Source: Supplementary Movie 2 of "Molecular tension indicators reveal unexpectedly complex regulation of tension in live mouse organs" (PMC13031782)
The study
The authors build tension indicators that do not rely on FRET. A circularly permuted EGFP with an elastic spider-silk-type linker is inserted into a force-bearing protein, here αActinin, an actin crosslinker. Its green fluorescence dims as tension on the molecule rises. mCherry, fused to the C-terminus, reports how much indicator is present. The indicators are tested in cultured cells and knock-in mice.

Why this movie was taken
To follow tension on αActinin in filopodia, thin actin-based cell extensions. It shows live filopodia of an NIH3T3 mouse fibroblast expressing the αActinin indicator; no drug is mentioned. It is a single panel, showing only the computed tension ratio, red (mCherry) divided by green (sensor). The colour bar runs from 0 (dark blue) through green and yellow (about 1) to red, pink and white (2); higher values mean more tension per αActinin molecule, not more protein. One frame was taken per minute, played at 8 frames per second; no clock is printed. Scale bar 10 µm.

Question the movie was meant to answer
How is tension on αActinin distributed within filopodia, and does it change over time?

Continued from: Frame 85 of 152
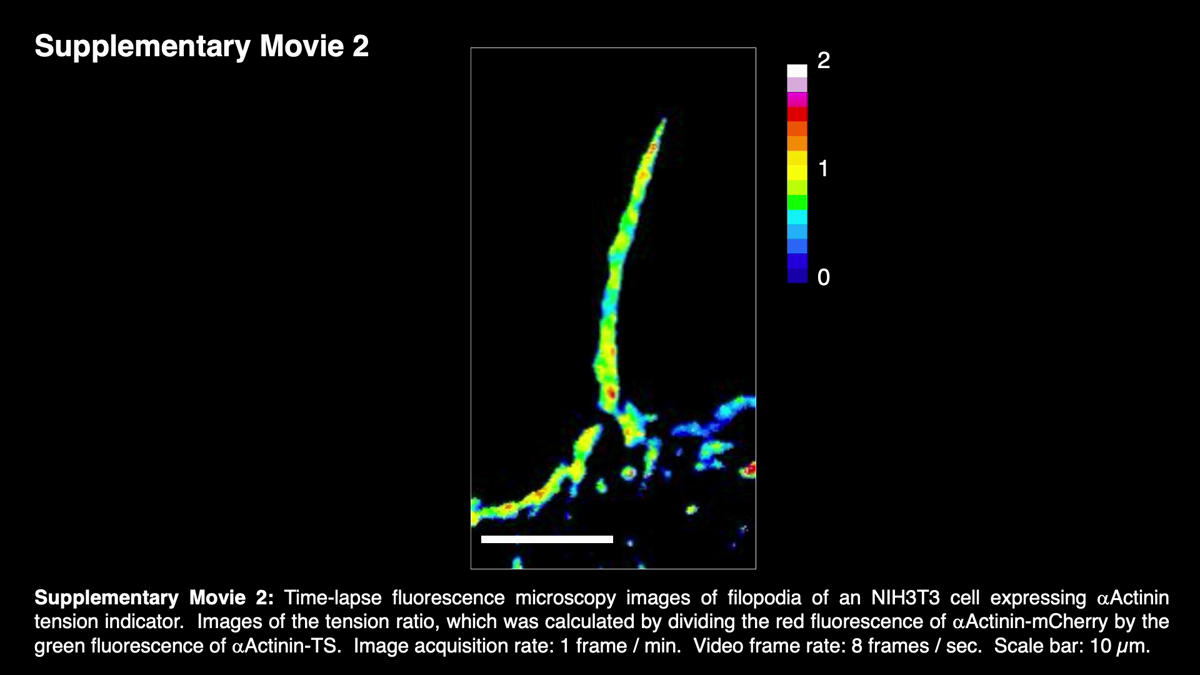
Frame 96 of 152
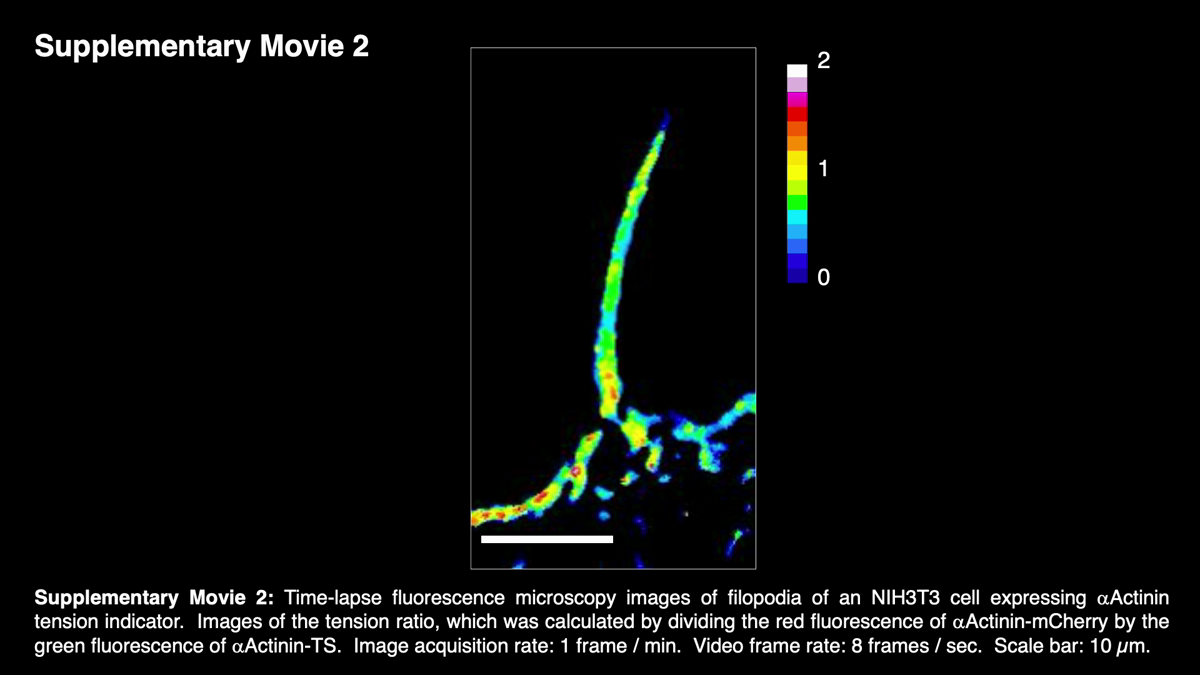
ΑActinin tension now falls along much of the filopodium and builds in the longer basal branch. The distal shaft eases to about 0.8–1, the mid-shaft low spreads at about 0.5–0.7, and load near the base, still peaking near 1.4, shrinks from roughly the lowest 6–7 µm of shaft to 4 µm. Meanwhile the inner spur focus strengthens to about 1.7–2 in two successive images, and the outer spur and sites beyond it reach 1.4–1.6 together, so load is not simply passing from one site to another here. Myosin may be pulling harder along this branch against adhesions, with the inner spur a preferred anchor. These opposite trends argue against a global channel drift.

The shaft is now joined to the short branch by only a thin thread, so it has lost most of its visible basal links as its load falls.

The outermost 2 µm of the filopodium drops from about 0.9 to below 0.3, while its reach grows by only about 0.5 µm. This is mostly a tip that was already there going low, not a fresh extension. Its crosslinkers may have unloaded, but so large a fall in so dim a part could equally be loss of mCherry signal or movement between exposures. In melanoma-cell filopodia, αActinin is scarce distally [PMC2910478].

The marginal strand thickens and recovers to about 0.5–0.6, so its earlier drop did not last.

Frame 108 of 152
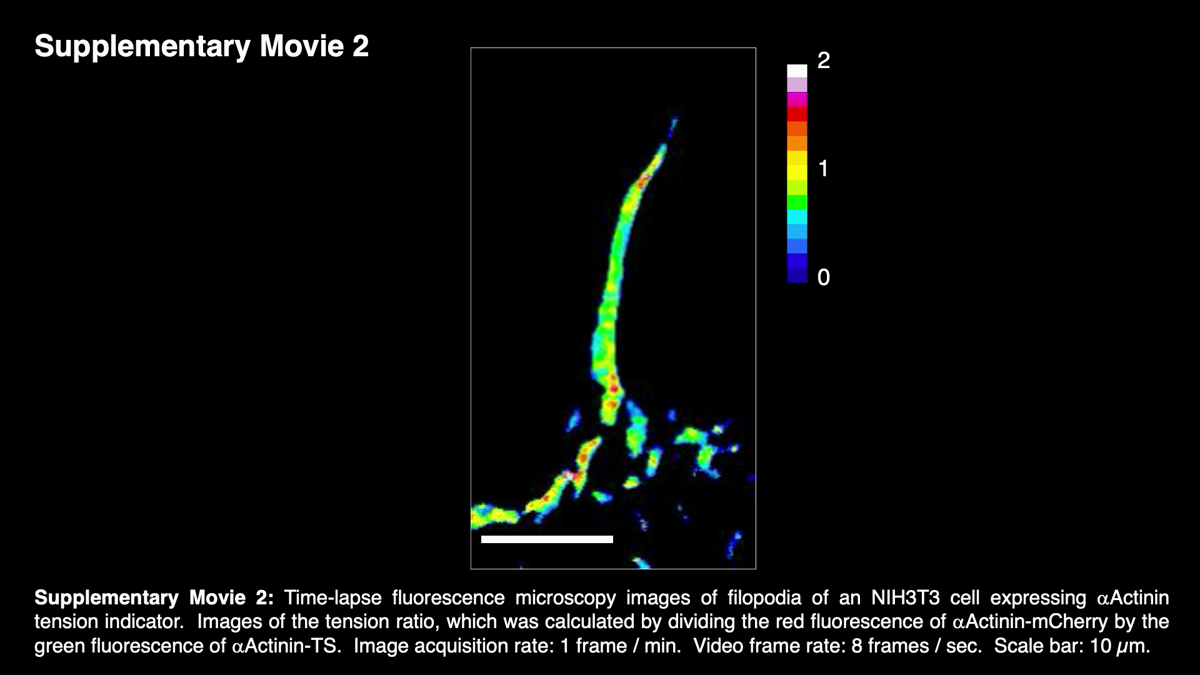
ΑActinin tension is concentrating again at both ends of the filopodium, while the mid-shaft stays at about 0.5–0.9. A focus behind the tip appears first as a single small spot near 1.5, disappears within a minute, then returns as a broader patch near 1.5. The distal shaft becomes more sharply bent in that same last minute, its turn rising from about 10° to 17°, and the loaded patch lies at and just beyond the bend. Bending should shear neighbouring filaments and load their crosslinkers, so the bend could be the cause, but a pull that both bends and loads the bundle would look the same.

At the base, the shaft parts from the short branch, apart from a passing thread, and its lowest 2–3 µm narrows into a neck with foci of about 1.5–1.6, below a wider, less loaded stretch. Perhaps the same pull is carried by fewer crosslinkers there, although the narrowing could be a focus effect.

The inner spur focus did not hold: it lapses as load spreads outward along the longer branch, then returns near 2 as the outer stretch eases, supporting intermittent pulling at a preferred anchor. The marginal strand breaks into pieces, by remodelling or loss of signal. The low-ratio thin end persists without advancing, so rapid outgrowth is unlikely.

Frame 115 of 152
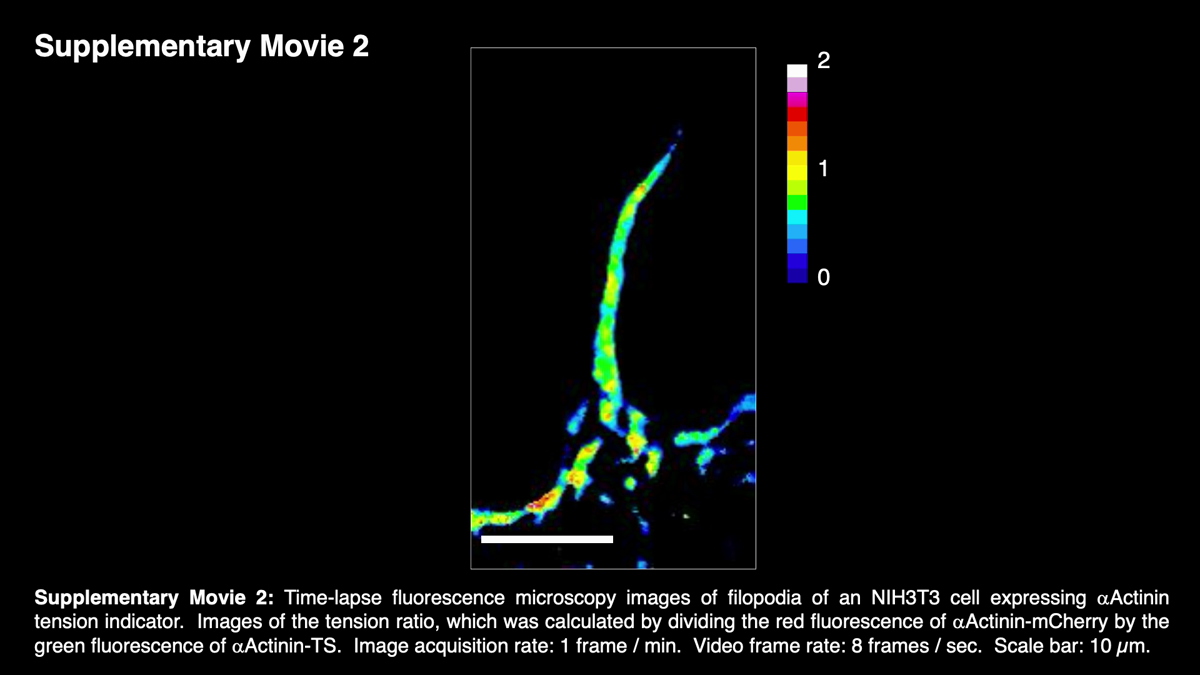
ΑActinin load surges around the filopodium's base and then largely dissipates. The basal focus rises from about 1.5 to nearly 2 as several sites along the longer branch reach about 1.4–1.6 together, although a gap of about 1 µm separates that branch from the shaft, suggesting a shared pull, probably from myosin nearer the cell body. The tip focus eases meanwhile, so this pull is not passed evenly along the bundle, and a global channel shift is unlikely.

The base then falls to about 1 or below and the inner spur to about 1.2, while the outer spur stays near 1.5–1.6. Local attachments probably release at different times. The shaft evens out at about 0.6–0.85, with mid-shaft patches near 1, so the mid-shaft is not always its least-loaded part.

The distal bend stays and slightly sharpens, to about 23°, while the crosslinkers around it relax from about 1.3 to below 1. A held bend therefore does not by itself keep αActinin loaded, perhaps because crosslinkers rebind in relaxed positions.

The tip recedes by almost 1 µm, either by slight retraction or by loss of dim signal. The short branch reconnects to the base and gains a focus of about 1.3, while the marginal strand rejoins at about 0.3–0.6, so its earlier breakup was not lasting loss.

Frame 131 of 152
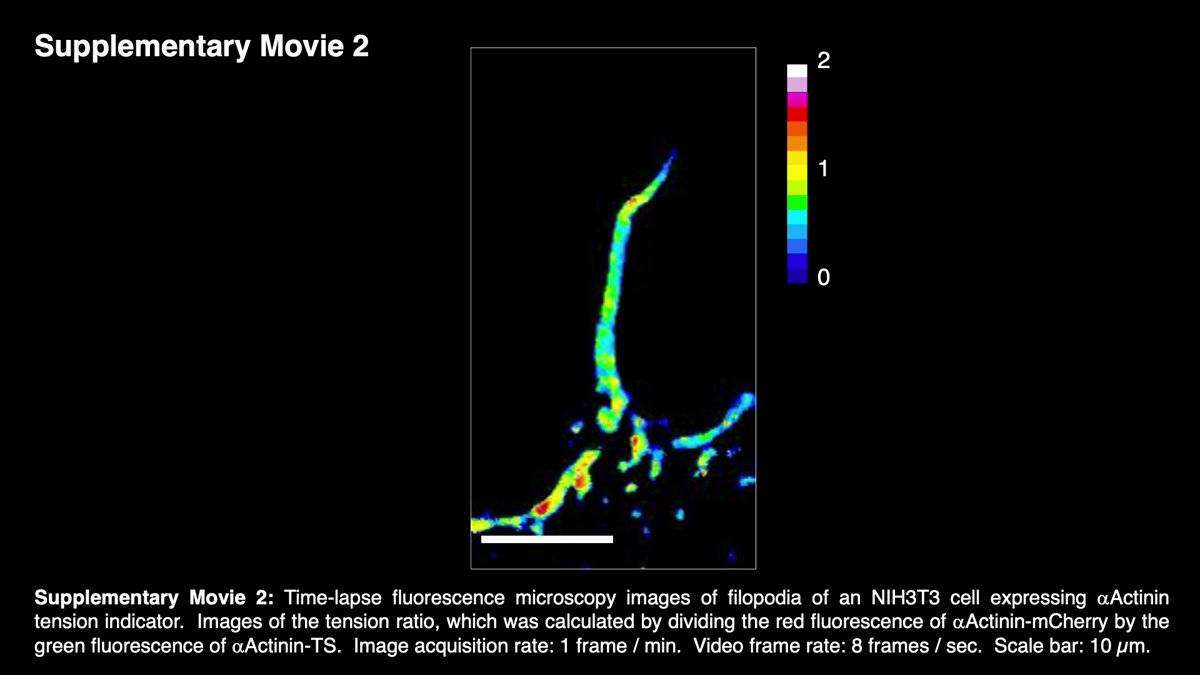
ΑActinin load returns to both ends of the filopodium as its tip recedes about 1–1.5 µm. The mid-shaft falls from patches near 1 to about 0.6–0.7, while a focus behind the tip rebuilds from about 1 to 1.5. The distal bend sharpens over the same minutes, from about 20° to 30°, into a kink that shifts slightly baseward, its αActinin then easing to about 1.4 as the kink holds. Load and bending rise together here, so which drives which cannot be told. A rearward pull may be buckling the bundle; in other cells, twist in the filopodial actin core also produces buckles [PMC8960877]. The outermost 2 µm stays very low, mostly below 0.4.

At the base, the shaft loses its link to the short branch and narrows into a hook, so no clear bundle joins it to either branch. Crosslinkers in the hook reach about 1.5–1.7, then ease to about 1 while it partly fills in. Load this high beside no visible link suggests an adhesion at the shaft's own end, or a connection out of focus.

On the longer branch, the inner spur unloads to about 0.7 and recovers to about 1.6, while the outer spur mostly stays at 1.4–1.7. The outer spur is now the steadier anchor, probably an adhesion.

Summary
ΑActinin crosslinks actin filaments, and the indicator reports load per molecule as mCherry divided by tension-dimmed EGFP. The movie holds 30 images, each repeated over several video frames; at the stated one per minute it covers 29 minutes. The first image lasts to frame 23, and nothing changes after frame 131.

At frame 1, a roughly 20 µm filopodium was loaded behind its tip (about 1.3–2), with a mid-shaft low near 0.6. By frame 36 (4 min) the distal shaft had swung about 2 µm and was still loaded. The shaft then lost its visible link to the longer basal branch (dim from frame 47, open for good from frame 77) and to the short branch (mostly from frame 100). Load rose and fell at the tip and base, sometimes together (frames 77 and 85), sometimes oppositely (frame 111). By frame 131 the tip had receded and the distal shaft was kinked, near 1.4 there and 0.6–0.7 mid-shaft.

Rearward actin flow, myosin pulling and adhesions probably set this pattern, but none was imaged.

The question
Tension on αActinin is uneven and changes within a minute. Load is often highest behind the tip, near the base and at two spurs on the longer branch, and usually lowest mid-shaft (frames 1, 66 and 131). It redistributes without matching changes in length (frames 20–30, 77–85). Over the whole movie the mean ratio falls by about 20% in the distal stretch and lower shaft, but hardly in the mid-shaft or longer branch, which argues against a global channel drift.

The movie answers the question partly. It shows one filopodium, without a force-insensitive control here to exclude pH or misalignment. The group's protocol acquires the two channels one after the other and warns that low signal and misregistration distort ratios [PMC13652716], so values in the thinnest parts, such as the very low outermost tip from frame 92, are unreliable. Causes cannot be assigned.

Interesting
1. The filopodium's base recedes and uncouples. Over 29 minutes the spurs and the shaft's lower end move about 2–3 µm away from the tip's original position, while the strand on the other side does not follow, and gaps open between shaft and branches. The process may be becoming a retraction fibre left by a withdrawing margin. The displacement is fairly certain, the gaps could be partly dim signal, and the identity is open. Membrane labelling and a wider field would test this.

2. Foci recur at the inner and outer spurs, sometimes alternating (frames 43, 77, 81), sometimes together (frames 36 and 111), even after the link to the shaft is lost. They may be adhesions under intermittent myosin pull. Recurrence is fairly certain, the cause speculative. Paxillin imaging, local myosin inhibition and a force-insensitive indicator would test it.

3. Load behind the tip and the distal bend rise together (frames 108 and 119–127), but the bend persists while load fades (frames 111–115). Load may follow active bending, with crosslinkers then rebinding in relaxed positions. Confidence is low, with two episodes and thin signal. Faster simultaneous two-channel imaging, with actin-flow tracking, could establish the order, and bending filopodia with a micropipette could test whether bending itself loads αActinin.

